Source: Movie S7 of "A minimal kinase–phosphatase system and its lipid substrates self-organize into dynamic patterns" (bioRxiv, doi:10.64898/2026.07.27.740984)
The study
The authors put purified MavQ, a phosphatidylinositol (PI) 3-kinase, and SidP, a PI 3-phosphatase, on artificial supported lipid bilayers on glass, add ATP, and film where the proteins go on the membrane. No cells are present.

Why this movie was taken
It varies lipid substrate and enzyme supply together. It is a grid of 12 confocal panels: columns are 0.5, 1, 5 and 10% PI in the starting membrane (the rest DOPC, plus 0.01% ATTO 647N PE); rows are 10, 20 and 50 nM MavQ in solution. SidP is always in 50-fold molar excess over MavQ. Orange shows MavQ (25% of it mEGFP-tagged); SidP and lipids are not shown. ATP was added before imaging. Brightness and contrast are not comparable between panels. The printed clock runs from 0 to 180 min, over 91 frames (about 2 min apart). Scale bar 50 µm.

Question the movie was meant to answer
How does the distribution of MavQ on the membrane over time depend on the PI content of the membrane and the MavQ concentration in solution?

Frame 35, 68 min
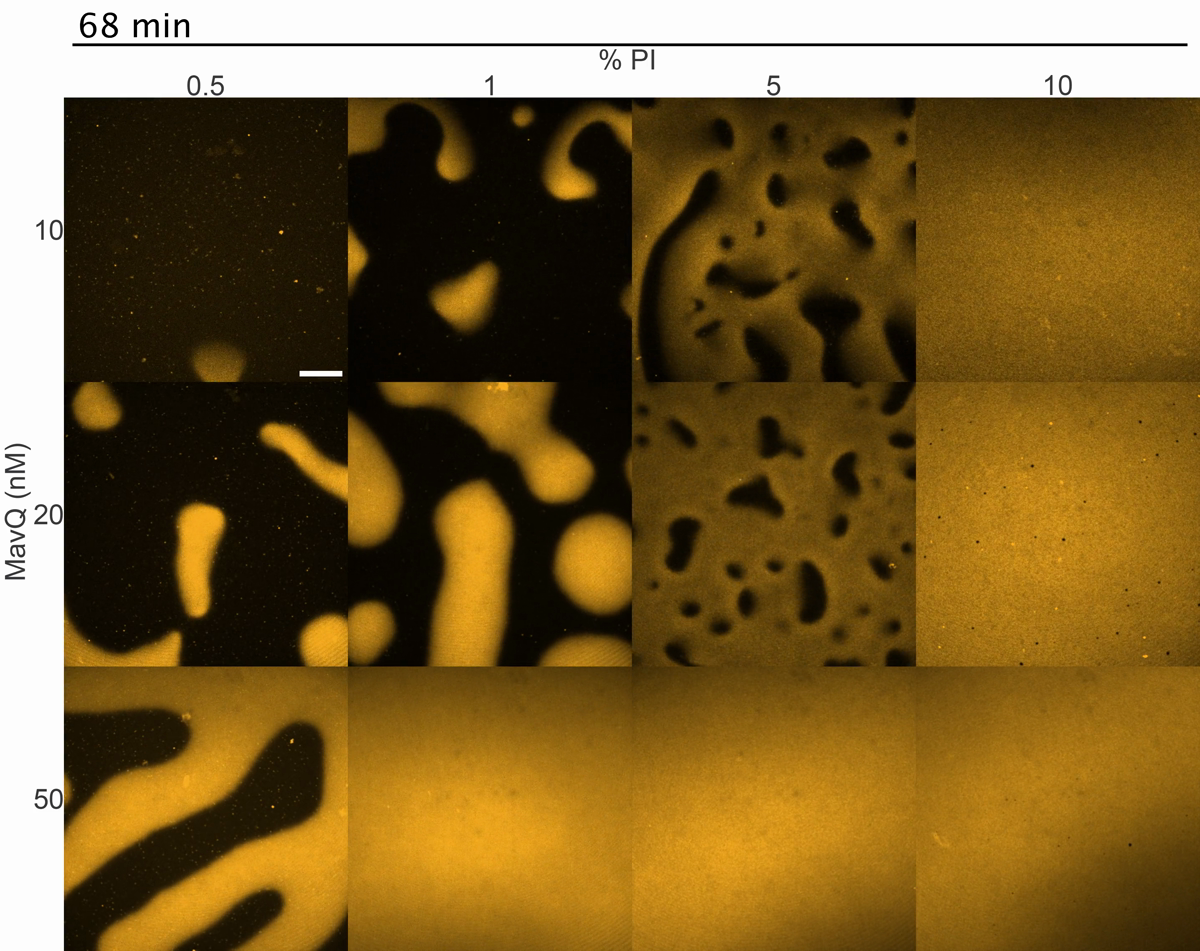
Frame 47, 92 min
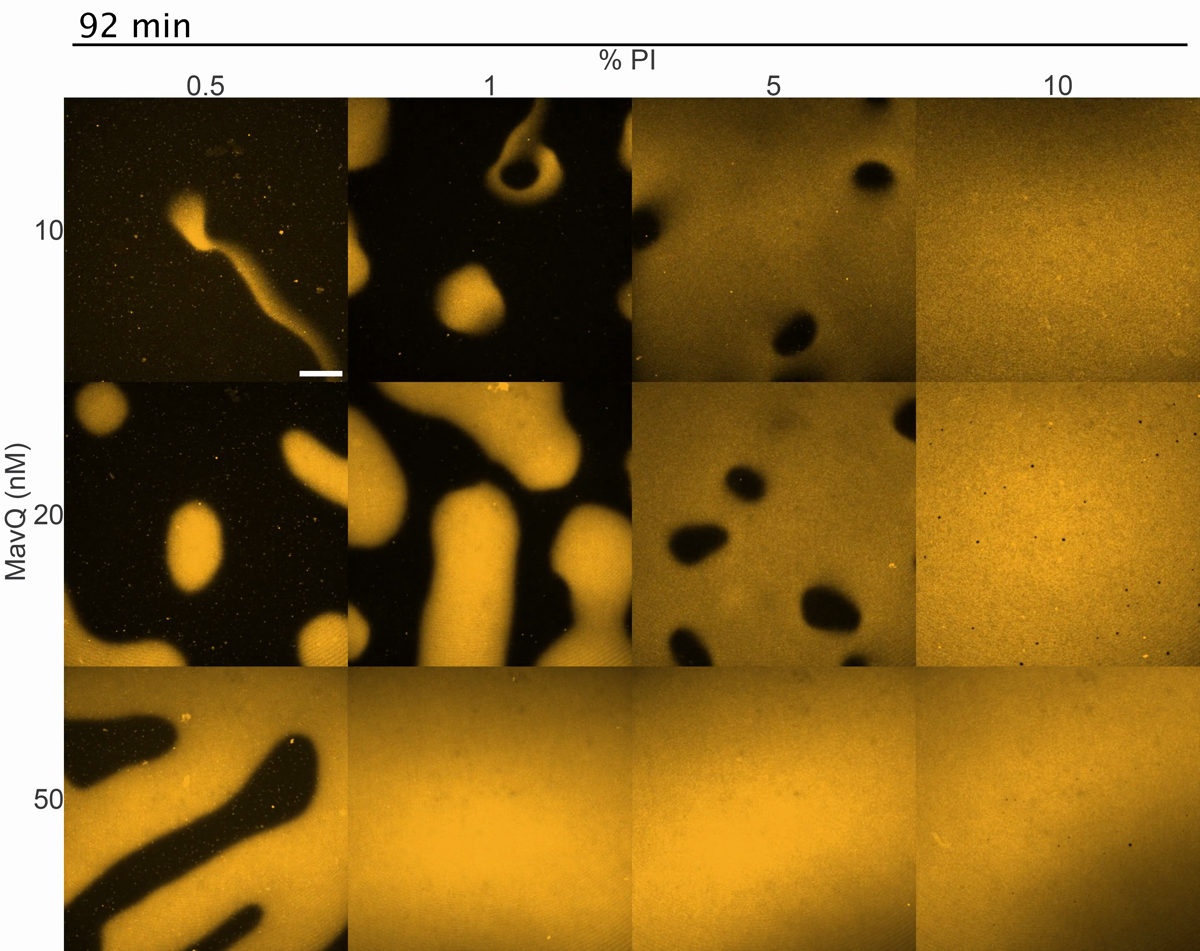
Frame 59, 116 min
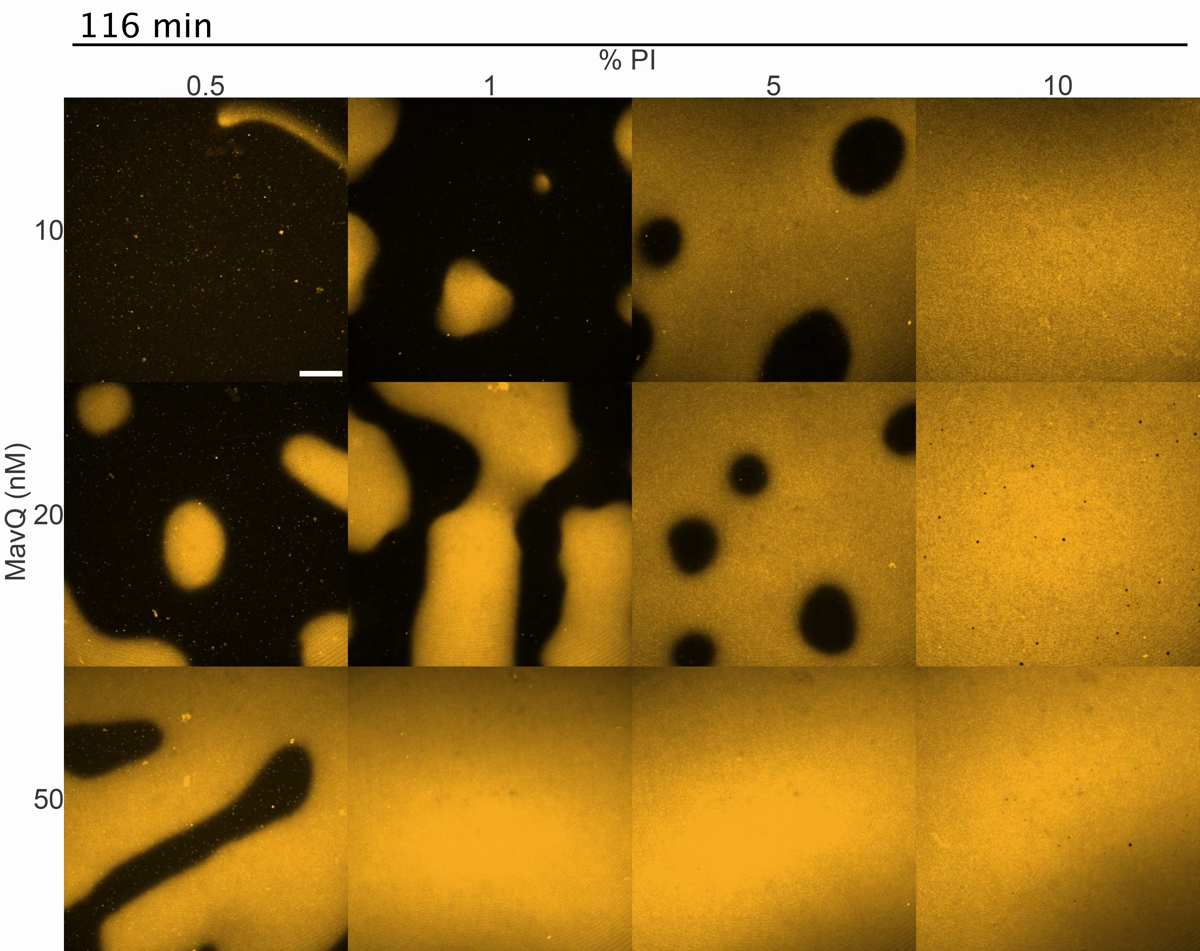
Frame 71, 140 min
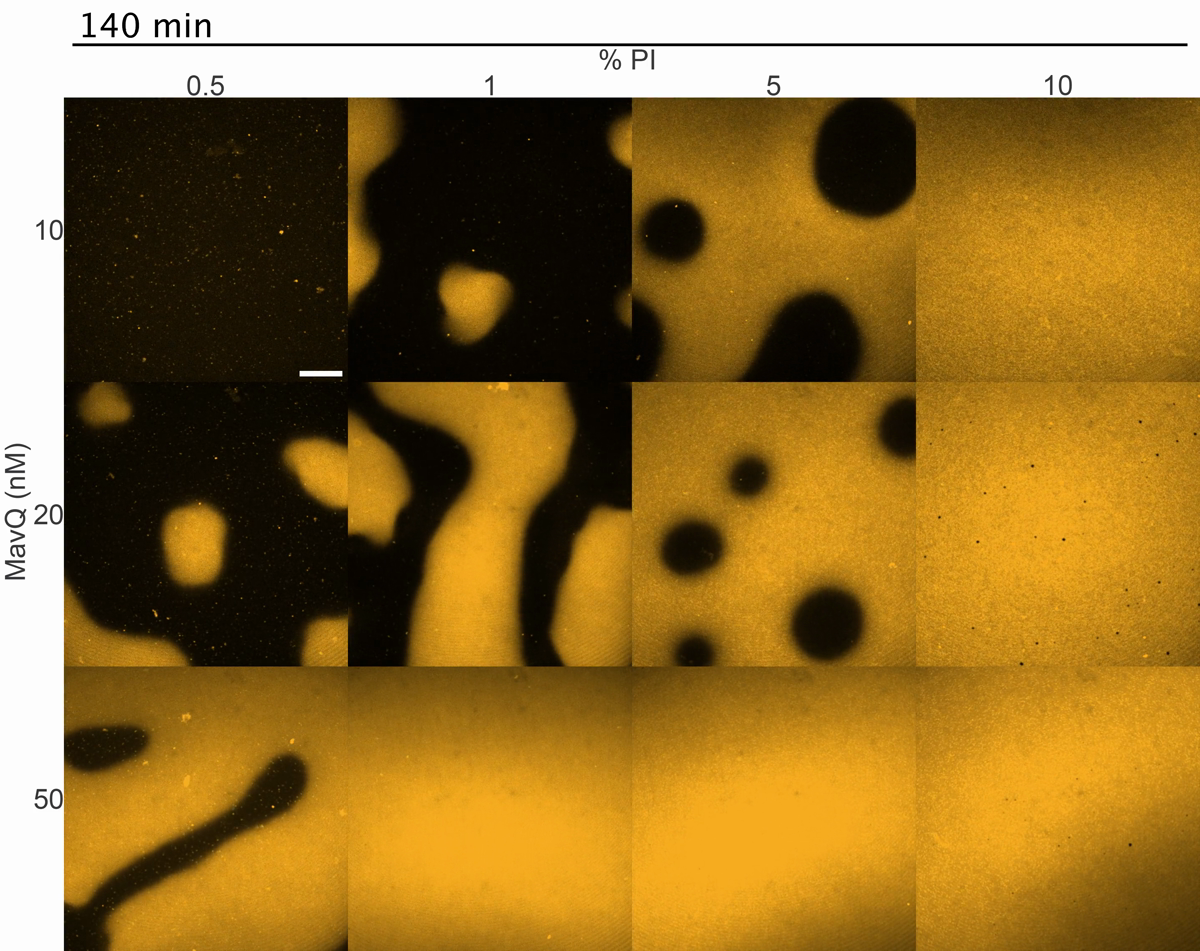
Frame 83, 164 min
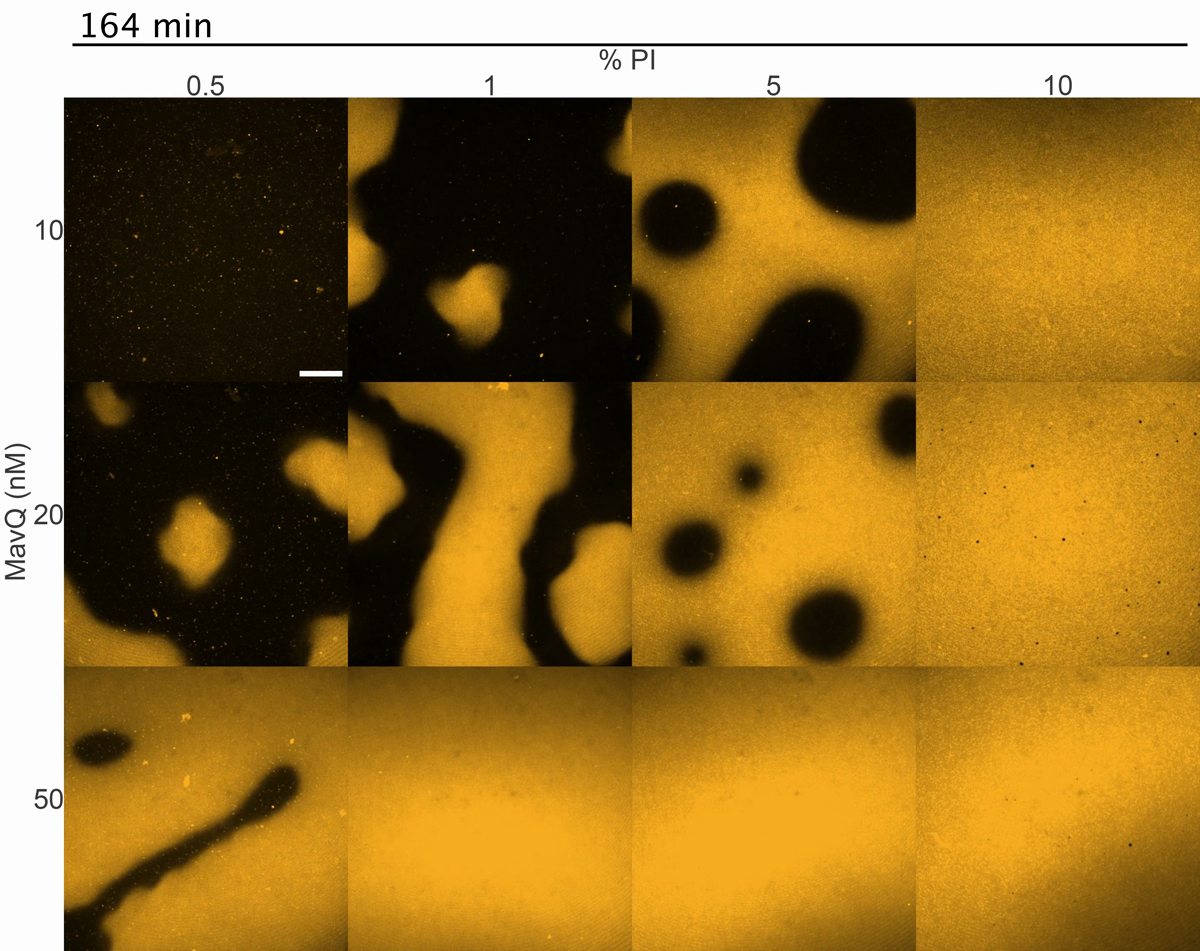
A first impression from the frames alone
A MavQ island of nearly constant size becomes a steadily rotating three-lobed rotor. Seen: from a lopsided, shape-changing spot at about 60-68 min, the island acquires three diffuse lobes that turn clockwise. One lobe replaces the next about every 14 min, so a turn takes about 42 min. The lobes deepen from about 138 to 180 min while the area barely changes. My rough scale-bar estimate puts the lobe speed along the rim near 6 µm/min, similar to the roughly 8 µm/min of the free fronts at 0.5% PI. Inference: each lobe may be a front of the same kind, trapped on a closed edge and chased by delayed SidP clearance. An edge-bound rotating mode differs from a spiral wave in a bulk medium, and simple smoothing by line tension would not produce it.

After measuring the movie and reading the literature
Rotating three-lobed enzyme island on a membrane
On an artificial membrane, one patch of a bacterial lipid kinase (1 of 5 isolated patches that could be followed) turns into a steady three-armed pinwheel as waves travel round its edge; the authors already show this very patch, with rotation arrows, in their supplement.

What cannot be shown comes first. SidP and PI3P are invisible in this movie, so delayed clearance by SidP is untested. Only one complete island is a steady rotor, so no rule linking lobe number to perimeter can be tested.

MavQ makes the lipid PI3P and binds it; SidP removes it. On a membrane with little PI, the pair leaves islands of MavQ in a bare sea. The first reader noticed that one island, at 1% PI and 10 nM MavQ, becomes a turning three-armed shape. It does. I traced its outline in every frame. A threefold deformation moves clockwise at about 8.7 degrees per minute, a turn in about 41 minutes and a new lobe about every 14, without stepping back over 2.7 turns. The phase error drops from 4.4 to 0.7 degrees while amplitude rises from 11 to 16% of the radius. The wavelength is 87 µm and the speed 6.1 µm/min. Area is flat only after 118 minutes; from 70 minutes it grows 24%. Fixed specks and synthetic controls exclude drift and analysis bias.

It is not typical. Of five complete islands followed for at least 12 frames, four in this movie and one in S17, only this one rotates steadily. Movies S16 and S19 had no eligible island. Waves do run along other edges: 6 of 12 contours at 0.5-1% PI are mainly one-way, three in each direction, and six are mixed. The only other late island has crossing waves and a 66 µm peak wavelength.

The best reading is a travelling active wave on a closed rim. That its lobes are ordinary fronts is plausible. Their leading slopes resemble a free front's in another panel, and their trailing flanks are steeper. The paper's free patch has the same steep rear and gradual front (Fig. 1C). Speed lies within the published wave range, though about 25% below the free head at 0.5% PI. Fig. 1F shows SidP closely overlapping MavQ, which does not favour a large lag.

The paper already has this. Fig. S4C shows the same island from 164 to 180 minutes with arrows marking rotation; the text likens wavy edges to capillary waves, and MavQ also rotates in corrals. I did not find the period, wavelength or growing regularity there. One arrow, beside the upper-left blob, seems opposite to the motion I measure, on an edge cut by the frame.

The observation is sound and now has numbers, but the phenomenon is published. What is left is a measurement of one island.

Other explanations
1. Active-emulsion 'capillary wave' instability (the authors' analogy). 45%, overlapping with the best explanation. For: edges undulate while area is nearly flat after 118 min. Untested: needs a dispersion relation and lipid channel.
2. Spiral with its core inside the island. About 10%. The core is nearly uniform in the corotating mean, but display scaling could hide a weak spiral.
3. Passive line-tension fluctuation. Below 3%. Amplitude grows and phase runs one way.
4. Drift, buffer flow or rigid rotation. Below 3%. Specks fixed within 0.3 px; one-way contours split 3 to 3 in direction.
5. Standing trefoil oscillation. Below 2% for this island. It is not excluded for the 20 nM / 0.5% PI island, where waves cross (62% clockwise; mode-4 phase error 29 deg).

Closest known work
Nearest: PMC13483921, the source preprint, read through its supplement PDF and figures. Same island and same rotation; what is left as new is only numbers on one island.
PMC5217063, opened in passages: Min protein spiral rotations in closed chambers. Same: rotation selected by geometry. Differs: imposed walls, no lobes on a self-made edge.
Raßhofer et al. 2025, Phys. Rev. Res. 7, 043240: not opened and not returned by the search; known here only through the source's citation.
PMC9177070 and PMC13490374: search abstracts only. Travelling versus standing Min waves; droplet interfaces driven by swimming bacteria.

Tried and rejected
Drift, duplicate frames, aliasing and analysis bias: rejected. Flow-imposed direction: rejected, 3 to 3 split. A four-lobed rotor at 20 nM / 0.5% PI: not supported; late mode 4 at 8.6 deg/min has 29 deg phase error and crossing waves. A shared edge wavelength: not supported, 66-116 µm among late usable peaks at 1% PI and on the 0.5% island. Fits at the search limit (32 min, 188 µm) were not used. Quiet controls: four 20 nM / 5% PI hole contours plotted, all near flat; 10 nM / 5% PI contours change slowly and were not counted as waves. Early islands at 10 nM / 1% (frames 12-31) and 20 nM / 1% (8-31): no steady rotation.

